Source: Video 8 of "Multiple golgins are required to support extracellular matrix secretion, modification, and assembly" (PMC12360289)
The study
The authors use CRISPR to knock out one of two cis-Golgi golgins (coiled-coil tethering proteins), GMAP210 or Golgin-160, in human RPE1 cells, and examine Golgi organisation and the secretion of extracellular matrix proteins.

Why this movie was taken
It follows one matrix cargo, SPARC, in a live GMAP210 knockout cell (clone KO2); companion movies show a wild-type and a Golgin-160 knockout cell. In the RUSH system, an unlabelled KDEL-streptavidin hook holds the cargo in the ER until added biotin releases it. Magenta is stably expressed SPARC-SBP-mScarlet-i (the cargo); green is transiently expressed mannosidase II-BFP (Golgi marker). Single panel, single-plane spinning disk confocal, 37°C. The clock (mm:ss) gives time after biotin addition; the movie starts at 05:00 and runs to about 54:55. The caption states one frame every 500 ms, but many frames in the file are repeats, so use the clock. Scale bar 10 µm.

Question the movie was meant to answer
After release by biotin, where is SPARC over time in a cell lacking GMAP210, and how does its distribution relate to the Golgi marker?

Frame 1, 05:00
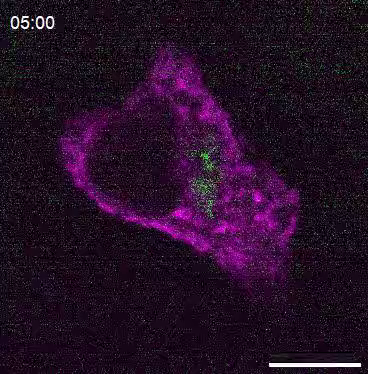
This RPE1 cell lacks GMAP210, a coiled-coil tether that, in other work, lets the cis-Golgi capture small, highly curved vesicles of the early secretory pathway (PMC4961469). The cargo is SPARC, a soluble secreted matrix glycoprotein held in the ER lumen by the KDEL-streptavidin hook. Biotin outcompetes its SBP tag for streptavidin and frees SPARC, which would normally leave through COPII exit sites, pass through the ER-Golgi intermediate compartment, enter the Golgi and move on in post-Golgi carriers. Releasing it as one wave asks whether, and how fast, cargo still reaches mannosidase II-marked membranes without this tether.

Five minutes after biotin, most SPARC is still in the ER: it spreads through the cytoplasm to the cell edges and surrounds the dark, excluded nucleus. Mannosidase II marks a lobed array about 9 µm long beside the nucleus, so the Golgi remains juxtanuclear, though one optical plane and a weak signal cannot show whether the ribbon is intact. SPARC is weaker there than in the surrounding ER, so little cargo has visibly arrived. Brighter SPARC patches elsewhere in the cytoplasm could be cargo gathering at exit sites or intermediate compartments, or simply dense ER; without an exit-site marker this frame cannot separate them.

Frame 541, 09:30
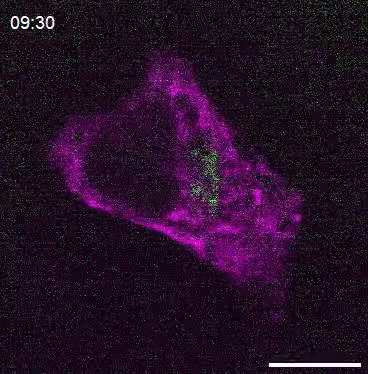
SPARC is still held mainly in the ER nine and a half minutes after biotin, with no visible wave into the Golgi. It fills the cytoplasm around the nucleus as before, and the mannosidase II area carries only about four-fifths of the SPARC signal of the ER around it, barely changed since the start. Biotin should free SPARC from the hook quickly, so the slower steps are probably sorting and packaging at exit sites. The Golgi of the companion wild-type cell is just as poor in SPARC at this time, so this lag is not evidence of a delay caused by GMAP210 loss.

One bright SPARC patch on the far side of the Golgi from the nucleus stays almost in place throughout. That argues against a carrier in transit, and at more than 1 µm long it is large for a single exit site, so dense ER or a cluster of exit sites is more likely.

The Golgi lobes rearrange slightly, but the array keeps its juxtanuclear place and its length of about 9 µm, with no dispersal.

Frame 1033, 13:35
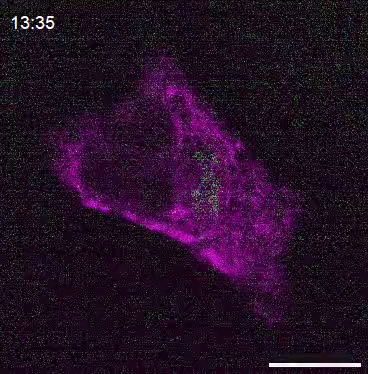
SPARC is still mostly in the ER at thirteen and a half minutes, but the first cargo may be reaching the Golgi. The mannosidase II area, which carried about four-fifths of the surrounding SPARC signal at 09:30, now carries about nine-tenths. A trickle of cargo entering the cisternae would explain it, but so would ER above or below the Golgi: haze over the nucleus rises a little in the same minutes, so part of the change is probably focal.

The bright SPARC patch beyond the Golgi fades between about 11 and 13:45 but remains traceable in the same place. The fine ER texture around it blurs and mannosidase II dims a little at the same time, so a loss of focus explains the fading better than export does, and the patch does not visibly travel to the Golgi.

The Golgi stays juxtanuclear and elongated, so loss of GMAP210 has not scattered it in this cell.

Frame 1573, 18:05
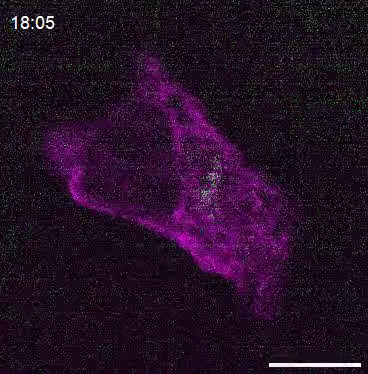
SPARC remains mainly in the ER at eighteen minutes, but a small amount now appears to be entering the Golgi. SPARC in the mannosidase II area matches the surrounding ER by about 15:30 and is some 15% above it by 18:05, and it begins to follow the shape of the array. Haze over the nucleus rises much less over the same minutes, so out-of-focus ER alone is an unlikely explanation. The arrival is still a trickle: no separate cargo-rich element stands out.

Mannosidase II contracts from a juxtanuclear array about 8.7 µm long to one of about 7 µm. Its brightest parts stay as bright as before, so bleaching is not the main cause; the Golgi is remodelling or part of it is leaving the focal plane. From about 17:30 a small mannosidase II element lies apart from the main array, next to the nucleus.

The SPARC patch beyond the Golgi is distinct again from about 14:15 to 16:15, then weakens in the same place without moving to the Golgi, as dense ER drifting in and out of focus would.

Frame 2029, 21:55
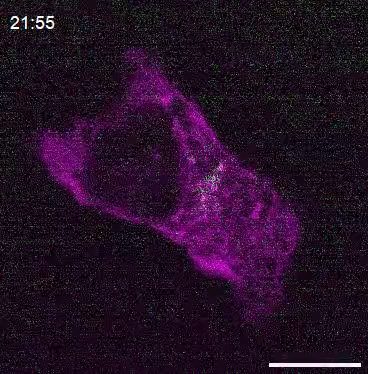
SPARC is now accumulating at the Golgi, although most of it is still in the ER at nearly twenty-two minutes. The mannosidase II area rises from about 15% above the surrounding ER at 18:30 to about 25% at 19:30 and 50% at 22:00, a continuous climb without an abrupt start. From about 20:40 SPARC-rich spots show among the Golgi elements, and by 21:55 they lie along the array and at its tip farthest from the nucleus, locally brighter than the adjacent ER. Out-of-focus ER would not readily follow the array's shape, so this is cargo in cisternae or in intermediate-compartment membranes close to them; one plane cannot separate these. Cargo can therefore reach the Golgi region without GMAP210. The companion wild-type cell passes from SPARC-poor to SPARC-rich at about 19 to 21 minutes, so first arrival is not visibly late here.

The small mannosidase II element beside the nucleus also begins to carry SPARC, so cargo is reaching Golgi membrane apart from the main array.

The SPARC patch beyond the Golgi persists and becomes more elongated, still without moving to the Golgi. The Golgi stays compact and juxtanuclear.

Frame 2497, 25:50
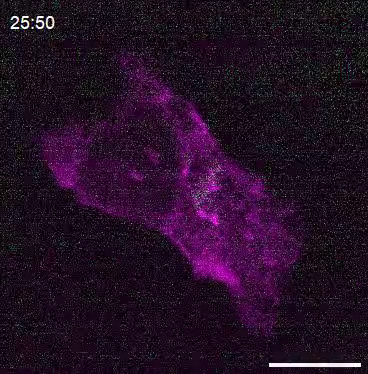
SPARC is building up at the Golgi, and by 25:50 the mannosidase II area carries about 1.6 times the SPARC signal of the surrounding ER. Spots among the Golgi elements brighten from about 23 minutes; by 25:50 a SPARC-rich element 2-3 µm long at the end of the array facing the cell's concave edge clearly outshines the nearby ER. The small mannosidase II element beside the nucleus brightens with SPARC too. Most of the cell's SPARC nevertheless remains in the ER.

Cargo lies both within the mannosidase II outline and at its end. More than half of the extra SPARC in the region falls inside the outline, but the brightest element sits where mannosidase II is weaker. Cargo may be collecting there in intermediate-compartment or cis-Golgi membranes before mixing with enzyme-rich cisternae, or those cisternae may hold little enzyme.

The SPARC patch beyond the Golgi weakens at about 23 minutes but is still traceable at 23:45 and 25:50, now as a small punctum in nearly the same position relative to the Golgi. This fits a lasting site of dense ER or exit sites better than a departing carrier. Spots over the nucleus at 25:50 appear as it becomes less dark, so a focus shift bringing in overlying cytoplasm is likely.

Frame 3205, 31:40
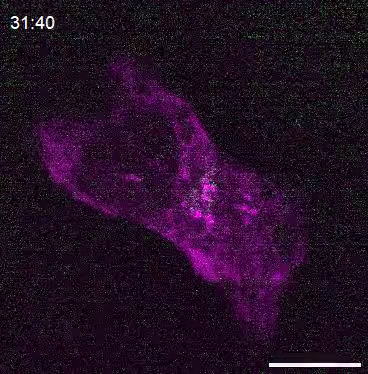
SPARC keeps accumulating at the Golgi and now occupies more of it, although much of the cargo is still in the ER at nearly thirty-two minutes. SPARC-rich elements line both ends of the mannosidase II cluster from 26:45, and the limb that had held less cargo brightens most by 28:45-29:45, overlapping mannosidase II there; the Golgi area is then about twice as bright in SPARC as the surrounding ER. This strengthens the case for cargo entering enzyme-bearing cisternae. Part of the cluster still has mannosidase II with little SPARC, so filling is uneven. The separate mannosidase II element beside the nucleus carries a bright SPARC spot from about 26:30 to 29:30, then weakens. Between 30 and 31:40 SPARC and mannosidase II in the Golgi dip together while the nucleus becomes less dark, so this pause is probably a small focus shift and not a halt in transport.

SPARC puncta 3-4 µm beyond the Golgi edge are distinct from about 27 minutes, at the site of the earlier dense patch, and form a brighter small group at 31:40 without obvious mannosidase II. Cargo concentrating at long-lived exit sites or intermediate compartments would fit; no directed movement or secretion is resolved. Spots over the nucleus fade, and an elongated one returns by 30:25, consistent with focus shifts.

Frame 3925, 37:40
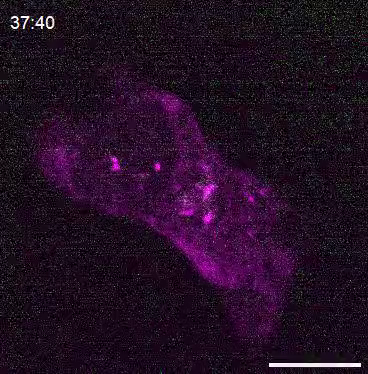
SPARC continues to concentrate in the Golgi up to about 34:30, after which a shift of the focal plane hides part of it. Between 32:30 and 34:40 cargo brightens along one limb of the mannosidase II cluster and overlaps the enzyme there, bringing the Golgi area to about 2.4 times the surrounding ER and supporting entry into enzyme-bearing cisternae. From about 35:30 SPARC and mannosidase II in the Golgi dim together, the ER weakens across the cell and the nucleus becomes less dark. The few compact cargo elements left at 37:40 therefore probably reflect a plane passing through less of the Golgi, and do not show cargo being drawn together or exported; the dimmer ER has the same likely cause, on top of a slower decline near the Golgi that began earlier.

SPARC structures about 1 µm long over the nucleus are faint by 34:10, brighten strongly as the nucleus becomes less dark, and hold their positions to 37:40, joined in part by thin threads. They are probably exit sites, intermediate compartments or ER in cytoplasm above or below the nucleus that the plane has moved into.

The structures beyond the Golgi change between spots and short, branched shapes without leaving that area, which suits remodelling intermediate compartments better than departing carriers. Secretion is not resolved.

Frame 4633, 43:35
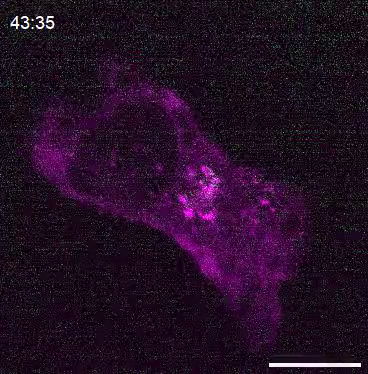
SPARC has spread into parts of the Golgi that had lagged, although the ER still holds plenty of cargo at 43:35. From 39:40 the few compact SPARC-rich elements are joined by others, and by 42:35 they form a broken arc through the mannosidase II cluster. Part of this gain is the focal plane returning: mannosidase II brightens again, the ER recovers, and mean SPARC in the Golgi only regains its level of 34:30, before the plane moved. The distribution has changed since then, however. The limb that held less cargo is brighter than at 35:30, while the brightest limb is not, so cargo is probably evening out through enzyme-bearing cisternae. The brightest SPARC still sits at the end facing the cell's concave edge, where mannosidase II is weaker, perhaps in cis-Golgi or intermediate-compartment membranes.

The SPARC structures over the nucleus become smaller, more numerous spots by 41:40, then nearly vanish by 43:35 as the nucleus turns darker with a sharper ER rim. That fits the focal plane moving back into the nucleus, leaving them above or below it, rather than cargo delivery.

More SPARC puncta appear beyond the Golgi at 41:40-42:35, without obvious mannosidase II. Some could be post-Golgi carriers, but their direction is unresolved and they arise where earlier puncta lay.

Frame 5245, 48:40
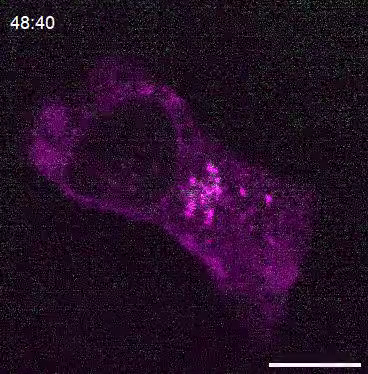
SPARC is held at the Golgi without visibly emptying it, while the ER still carries a substantial pool nearly 49 minutes after biotin. The broken arc of cargo resolves into more separate, compact elements around a centre where SPARC and mannosidase II share many pixels. The cargo-rich element at the end away from the nucleus persists and becomes more elongated, still with little mannosidase II. Entry from the ER may be roughly balancing exit, or both may be slow; this movie cannot distinguish them.

Beyond the Golgi, the short, branched SPARC structures of 44:25 give way to two compact bodies under 1 µm across. From about 45:20 these remain traceable, drifting only 1-2 µm, the nearer one slightly toward the Golgi. That weakens my suggestion of post-Golgi carriers, which usually move quickly along microtubules, and favours peripheral exit sites or intermediate compartments. Neither visibly merges with the Golgi, and no secretion is resolved.

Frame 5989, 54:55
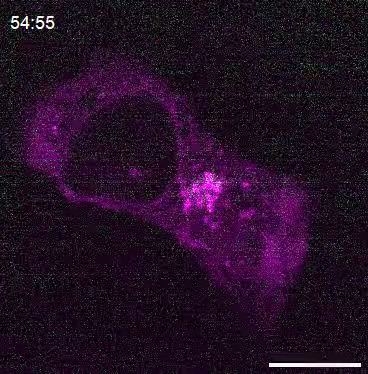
SPARC now fills the Golgi more completely: between 50:45 and 51:50 the separate cargo-rich elements give way to a nearly continuous mass that overlaps mannosidase II closely, and this lasts to 54:55 with the Golgi area about 3.5 times as bright in SPARC as the surrounding ER. Cargo is probably spreading through enzyme-bearing cisternae, although Golgi compaction or a small focus shift could also close the gaps. The cargo-rich element poor in mannosidase II at the cluster's end lies closer to it by 51:50, then weakens to faint spots; cargo passing from pre- or cis-Golgi membranes into the stack would fit, but no transfer is resolved.

Beyond the Golgi, the two compact SPARC bodies gain a small neighbour at about 50 minutes, then fade by 52:50, leaving changing, weaker spots and a short tubule-like structure that has lain there since about 49 minutes. Maturation, export or loss of focus could explain this.

Nearly 55 minutes after biotin, SPARC reaches the Golgi without GMAP210, yet a large ER pool remains: the Golgi region holds only about a fifth of the SPARC in this plane. In the companion wild-type cell it holds nearly a third by 43 minutes, which hints at weaker accumulation here, though these are single cells in single planes. SPARC in the plane as a whole has fallen only slightly since the start, so net loss by secretion is not evident.

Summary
SPARC must leave the ER, pass through intermediate compartments and enter Golgi cisternae before secretion. This cell lacks GMAP210, a cis-Golgi tether that, in other work, captures small, curved vesicles (PMC4961469); depleting it slowed another cargo, VSV-G, both from ER to intermediate compartment and from there to the Golgi (PMC4406126). Biotin frees SPARC from its ER hook, so the movie shows whether and when cargo arrives without the tether.

Until about 13 minutes SPARC is weaker at the juxtanuclear mannosidase II membranes than in the ER around them. It equals the ER there by about 15:30, exceeds it by 17:30-18:30, and forms SPARC-rich spots from about 20:40. The Golgi area reaches twice the surrounding ER by 29:30 and about 3.5 times by the end, as uneven elements become a broken arc by 42:35 and a nearly continuous mass from 51:50. A focus excursion from about 35:30 to 42 dims Golgi and ER together and brings bright SPARC structures over the nucleus into view. Small SPARC structures also appear and remodel in the peripheral cytoplasm. SPARC near the Golgi falls by about a third, but the ER keeps much cargo, and total SPARC in the plane changes little. Secretion is not resolved.

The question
Largely answered for this cell. Without GMAP210, SPARC is in the ER through about 13 minutes, begins to enrich at the Golgi at 15 to 18, and from about 20:30 most of the extra SPARC in the region lies within the mannosidase II outline, with the brightest element at its weaker end from 25:50. At 54:55 a compact mass overlaps mannosidase II closely, yet the Golgi region holds only about a fifth of the SPARC in the plane. In the companion wild-type cell SPARC overtakes the surrounding ER at about 19 to 21 minutes, so first arrival is not visibly delayed here; but by 43 minutes nearly a third of its in-plane SPARC is at the Golgi, against about a fifth here. Whether GMAP210 loss weakens accumulation requires more cells. Exact overlap is limited by the weak BFP signal, and one plane cannot separate intermediate-compartment, cis-Golgi and medial membranes.

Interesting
1. SPARC arrives on time but drains less from the ER. By about 43 minutes ER SPARC has fallen by about a quarter here and about two-fifths in the wild-type cell. Efficient arrival of the first cargo with a lower sustained flux would fit, as would a larger hooked pool. Confidence is moderate for the timing, low for the amount, since the wild-type cell also shrinks in the plane and bleaching is unknown. Whole-volume SPARC measurements in many cells would test it.

2. A peripheral SPARC site is long-lived. The dense patch seen at 05:00 and the puncta seen from about 27 to 44 minutes occupy nearly the same place, 5-6 µm from the Golgi centre, and later compact bodies there stay traceable for minutes from about 45:20, drifting only 1-2 µm. They may be exit sites or intermediate compartments that retain cargo. Confidence is moderate that they are not fast carriers. Sec31 and ERGIC-53 markers, with fast volumetric tracking, would identify them.

3. Bright SPARC structures over the nucleus at 35:30-42:30 track a focus shift, so they probably lie above or below it. A faint spot within the nuclear outline from about 50 to 54:55, when the nucleus is dark with a sharp rim, fits that less well; a nuclear-envelope invagination carrying ER lumen is possible. Confidence is low. Z-stacks with a lamin marker would decide.

